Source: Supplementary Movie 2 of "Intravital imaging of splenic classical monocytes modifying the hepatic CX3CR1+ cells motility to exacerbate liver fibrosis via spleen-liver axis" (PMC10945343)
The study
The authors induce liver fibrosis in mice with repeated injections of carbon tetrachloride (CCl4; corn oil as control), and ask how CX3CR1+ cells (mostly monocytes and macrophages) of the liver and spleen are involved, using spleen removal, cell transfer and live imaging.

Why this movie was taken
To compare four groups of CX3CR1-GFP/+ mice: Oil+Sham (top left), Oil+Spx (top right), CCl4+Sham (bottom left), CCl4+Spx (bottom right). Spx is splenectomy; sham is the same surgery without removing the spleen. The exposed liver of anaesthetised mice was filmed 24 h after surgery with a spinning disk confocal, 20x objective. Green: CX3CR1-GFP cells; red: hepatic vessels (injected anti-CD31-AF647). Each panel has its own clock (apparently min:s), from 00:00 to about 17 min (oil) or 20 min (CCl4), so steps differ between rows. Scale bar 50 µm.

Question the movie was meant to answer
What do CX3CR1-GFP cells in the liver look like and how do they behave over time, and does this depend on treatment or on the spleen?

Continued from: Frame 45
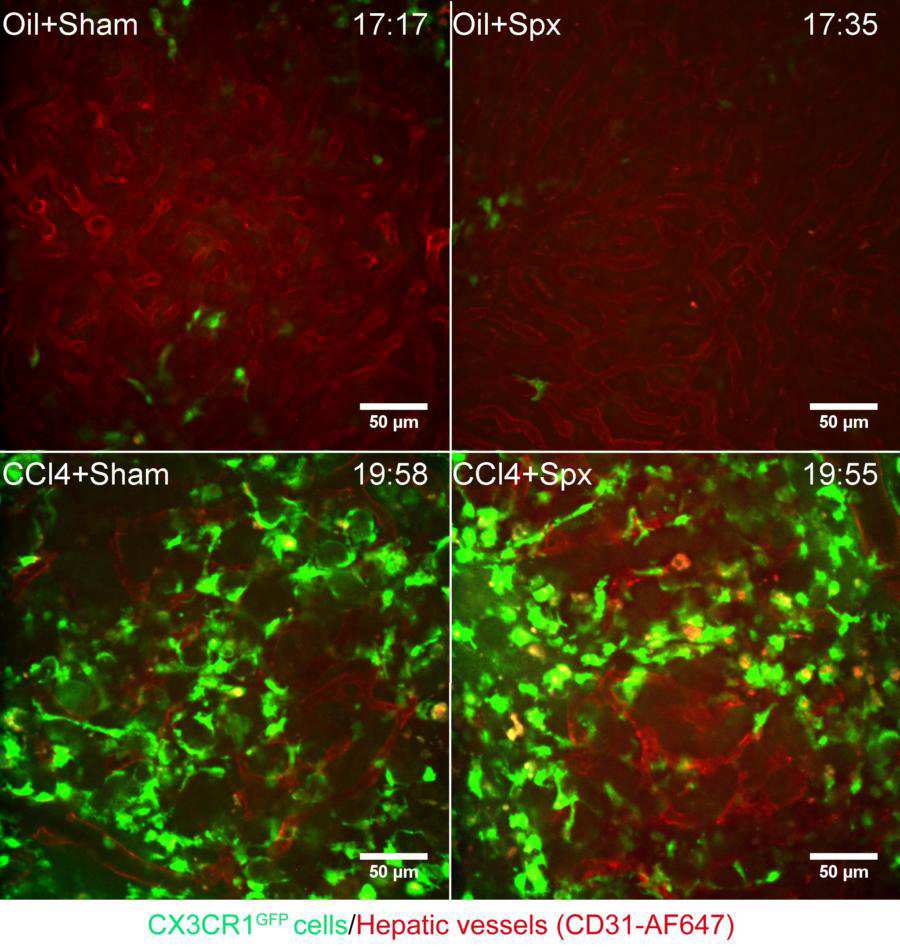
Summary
In the resting liver, CX3CR1-GFP cells are few and lie among CD31-lined sinusoids. After repeated CCl4, GFP cells crowd the tissue as clusters, cords and partial rings among irregular CD31-marked vessels. This infiltrate was already in place at 00:00.

Two behaviours coexist over 17–20 minutes. Tissue cells, the large majority, hold position and reshape or retract processes, as adhesive macrophages probably would. In CCl4+Sham, GFP-positive pieces hugged a dark space about 25 µm across from 00:00 to 19:58 without closing it, and nearby processes withdrew between about 1 and 5 minutes. A small minority travels inside vessels. In the wide vessel of CCl4+Sham, one rounded cell crawled at roughly 4–9 µm per minute, crossed the lumen and probably turned back; another appeared at 14:04 and moved about 40 µm in 2.3 minutes the other way. Single small cells crawled at about 3–6 µm per minute in both oil livers. These speeds and opposed directions match patrolling monocytes in mouse liver (PMC4072804). In CCl4+Spx, a one-step change at about 09:03–09:30 altered cells and vessels across the field, so it was probably a focal shift; the dual-signal cell kept its bent shape throughout.

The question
The movie answers partly. Treatment clearly matters for abundance and organisation: GFP signal fills roughly 15–20% of the CCl4 fields and well under 1% of the oil fields. Tissue cells are settled in every group, while crawling cells are intravascular and occur with and without CCl4.

The spleen's role is unresolved. CCl4+Spx cells look more compact and CCl4+Sham cells more branched, but both forms occur in both livers and focal depth affects shape. Crawling persists in Oil+Spx. No cell crawls in the visible lumen of the CCl4+Spx vessel, but that lumen is small and at the edge of the field. In the companion movie of the same groups, cells lie along the walls of both CCl4 vessels. GFP cells away from the walls are more frequent in CCl4+Sham (about 1.7 against 0.4 per 10,000 µm²), but counts nearer the walls do not separate the groups. An effect on supply from blood is therefore possible, not shown.

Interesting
1. The CCl4+Sham vessel may show recruitment in progress: cells appear from the blood, crawl both ways, and one reaches the GFP cells packed along the wall. Crawling is clear; crossing the endothelium is not seen. If the spleen supplies these cells, splenectomy should lower their number per vessel area. Test with counts in many matched vessels, Ly6C labelling and blocking of integrins.

2. In CCl4+Sham, GFP cells wrap rounded spaces about 25 µm across, about hepatocyte size. They could be crown-like contacts with injured or fat-laden hepatocytes. The wrapping is clear; the target's identity is a guess. Test with a hepatocyte reporter, lipid dye and death dye, in z-stacks over hours.

3. Dual-signal cells are conspicuous in CCl4 livers and cover more of the CCl4+Spx field (about 1.4% against 0.4%). They may hold autofluorescent lipofuscin or red-cell debris, perhaps because the liver takes over clearance from the missing spleen; antibody uptake is an alternative. With one field each, and a brighter CD31 background in CCl4+Spx, confidence in the group difference is low. Test with no-antibody controls, spectral imaging, iron staining and labelled aged red cells.

